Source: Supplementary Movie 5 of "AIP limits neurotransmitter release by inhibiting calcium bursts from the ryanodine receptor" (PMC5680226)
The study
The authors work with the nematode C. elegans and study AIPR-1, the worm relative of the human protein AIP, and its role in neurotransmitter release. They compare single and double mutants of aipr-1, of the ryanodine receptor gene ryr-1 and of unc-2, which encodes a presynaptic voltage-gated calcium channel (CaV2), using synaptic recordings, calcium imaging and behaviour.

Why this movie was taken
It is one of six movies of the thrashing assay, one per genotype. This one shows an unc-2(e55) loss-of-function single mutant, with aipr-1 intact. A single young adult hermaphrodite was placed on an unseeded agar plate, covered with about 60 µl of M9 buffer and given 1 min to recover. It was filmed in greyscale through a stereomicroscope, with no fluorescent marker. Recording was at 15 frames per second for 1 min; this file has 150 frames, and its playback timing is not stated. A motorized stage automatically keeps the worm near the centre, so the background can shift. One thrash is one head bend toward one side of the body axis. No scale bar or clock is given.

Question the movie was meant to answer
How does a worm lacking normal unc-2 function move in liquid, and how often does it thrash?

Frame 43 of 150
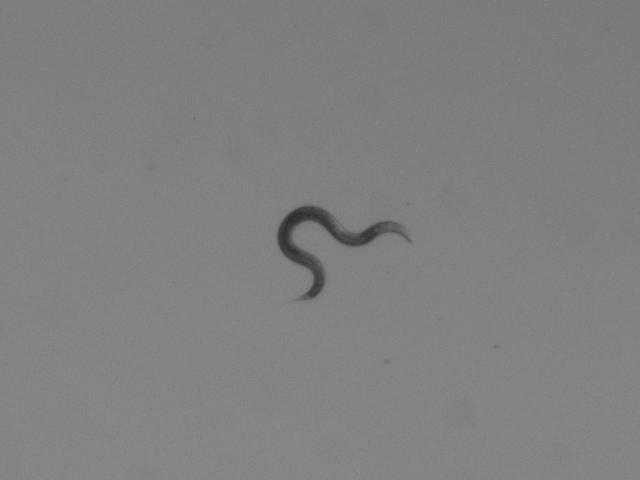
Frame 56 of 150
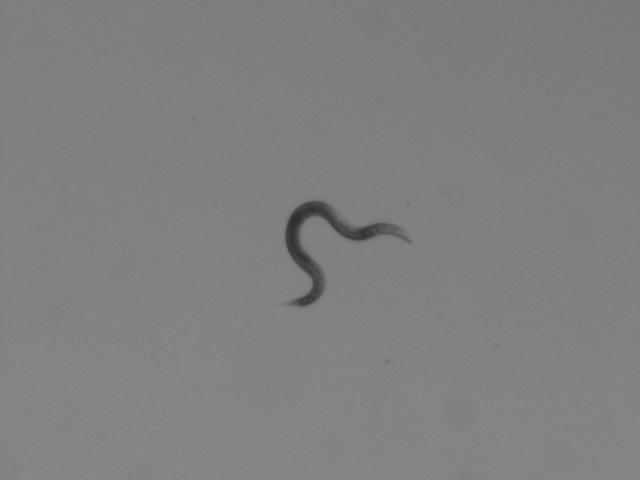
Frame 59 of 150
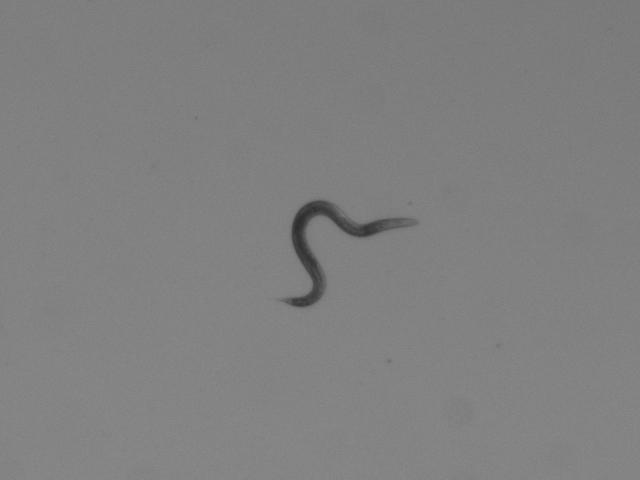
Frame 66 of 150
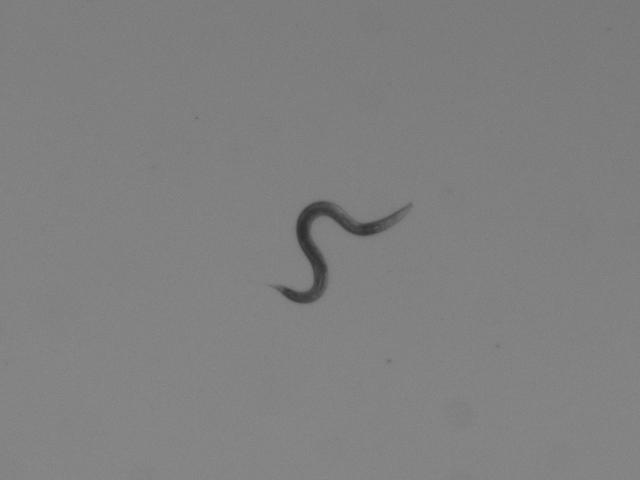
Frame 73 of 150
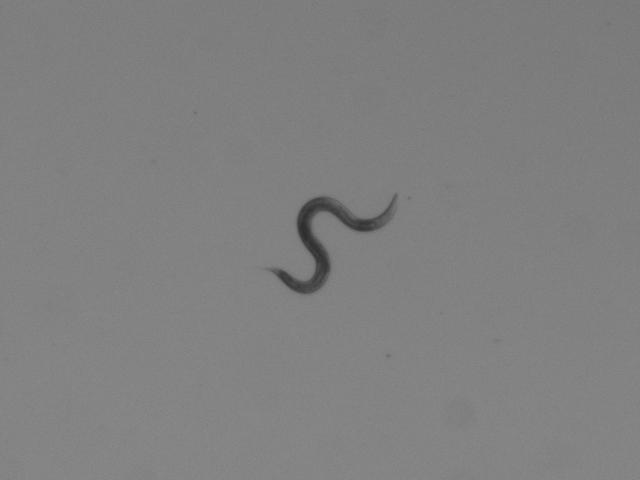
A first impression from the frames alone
Long hold ends in a near-simultaneous release along the body. The frames show a posture that barely changes up to frame 52. Then the head opens, the arch loosens, the trunk behind it straightens and the tail extends outward, all by about frame 60. A travelling wave should reach these regions one after another. Near-synchronous change suggests a shared event, for example withdrawal of a common command drive or the end of prolonged muscle activity. Mechanical coupling through the stiff body is an alternative. A dropped frame near 55 to 56 exaggerates the step, but the change continues through frames 56 to 59.

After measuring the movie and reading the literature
Two same-side bends let go together
In one film of one nearly motionless calcium-channel mutant worm, the posture was not released all at once: during a very slow tail-to-head bending wave, the head and one stretch of the rear body, both bent to the same side, let go within about two video frames of each other while the middle of the body did not let go.

This rests on one event in one worm: the only unc-2(e55) movie. Cause, repetition and the chance of such a pairing are untested.

The first reader saw a held posture end in a nearly simultaneous release of head, arch, trunk and tail. Tracing the midline in every frame shows that half of this is right. The head holds and flips: its curvature falls from 9.3 to 5.1 in the step 55->56 and passes zero by frame 62. The posterior trunk speeds up its unbending four- to six-fold from frame 53.7-53.9, in the same frame as the head or one or two earlier, at three segmentation thresholds. The arch does not loosen: 50-58% stays nearly flat and 35-50% tightens, as it had all through the supposed hold. The stage shift comes one frame later, and the midbody, used as an internal clock, shows no jump. The head step is ordinary for wild type.

The kymograph supplies what the stills hid: a very slow bending wave running from tail to head, as in backward movement. Its posterior front passes 85, 73, 61 and 49% at frames 11, 56, 73 and 144. The head flip fits the arrival of another front that had crept from 24 to 18% over 55 frames. These same-polarity fronts lie 55-63% of the body apart, about one wavelength, so near-zero lag needs no body-wide event.

That account is incomplete. At frames 54-60 both same-polarity fronts speed up, from 0.07 to 0.55 and from 0.16 to 0.84% body per frame, while the opposite front between them slows from 0.31 to 0.16. Uniform wave advance does not predict this. Nor are the two sites always linked: at frames 13-25 the posterior front moved fast alone, and a head flick at 22-25 had no posterior reply. A side-selective influence, sticking to the agar, mechanics and chance all remain; the drag calculation failed force balance. The five other genotypes, judged by eye, move faster and mostly forward, so they neither confirm nor exclude it.

The source paper plots thrash counts only. The nearest known work makes slow backward waves unsurprising: in ablated worms e55 slows reversal while sparing long-lasting currents, and head bending switches like a relaxation oscillator. No neurons or muscles were imaged here, so that link is inference.

Verdict: a measurable paired release, not a whole-body one; a new instance of known behaviour, with a modest open question about sides.

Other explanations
All for 1 event.
1. Body-wide release (loss of a common command or end of muscle activity everywhere): about 5%. For: onsets within about 1-2 frames. Against: the 35-58% arch does not relax and the middle front slows.

2. Passive mechanical coupling from the head flip: about 10%. For: one body in fluid. Against: the posterior starts no later than the head; no like change between. In a rough drag calculation the moment at 55->56 peaks near 50%, where curvature does not change, and is about half as large near 70%, where it does; but the calculation failed force balance, so this test is not decisive.

3. Sticking to agar, then slip: about 10%. For: thin fluid over agar, unbalanced force in a check. Against: midbody moved during the hold. Not tested.

4. Dropped frames or stage jump: about 2%. Against: stage step one frame later, no middle-front jump, change continues for several frames.

5. Chance pairing of two independent local releases: about 5% as a full account. For: fronts moved independently at 13-25. No null test was run.

6. Side-selective shared signal: about 8%. For: the two same-polarity fronts, not the opposite one. Against: n = 1, and the uncoupled behaviour at 13-25.

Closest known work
Nearest: PMC8966088 (opened by keyword): after premotor and B-neuron ablation, unc-2(e55) has fewer phasic and tonic rhythmic currents, unaffected long-lasting ones (about 10 s in ablated wild type), and sluggish backward movement. Left as new: an intact unc-2(e55) worm in liquid, and the paired same-polarity front release; no such event in the passages read.

PMC5780044 (opened by keyword): A-type motor neurons are distributed oscillators for tail-to-head waves; unc-2(e55) cuts their bursts, calcium oscillation and reversal speed. Same: slow tail-to-head wave. Differs: ablated animals.

PMC8560089 (opened): head bending as a relaxation oscillator with rapid threshold switching (about 100 ms). Differs: forward-moving worms.

PMC5780042 (opened): head and tail rhythms can be uncoupled. Differs: forward, mostly induced.

PMC6713474 (opened): unc-2(lf) thrashes 4.8 per 30 s in M9; e55 reverses rarely. Counts only.

PMC4811018 (opened): CB55 thrashing counts in liquid; no posture dynamics in the passages read.

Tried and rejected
- Head-posterior velocity correlation (r = 0.72, zero lag, no shift in 130 higher): not used, because shared slow trends drive it and it is still 0.55 without the event.
- Raw pixel-difference peaks at 55-57 and 71-72: partly stage steps.
- Drag-moment calculation: force balance failed, indicative only.
- Tail-tip timing: too noisy.
- Zero-lag comparison across genotypes: periodic waves alias the lags, so not a clean control.
- Search for a published whole-body stalled-wave release: nothing matching in one search.
- Not run: a null for joint front acceleration, an event detector on the other five movies, a segmentation-threshold sweep of front speeds (only smoothing was varied).

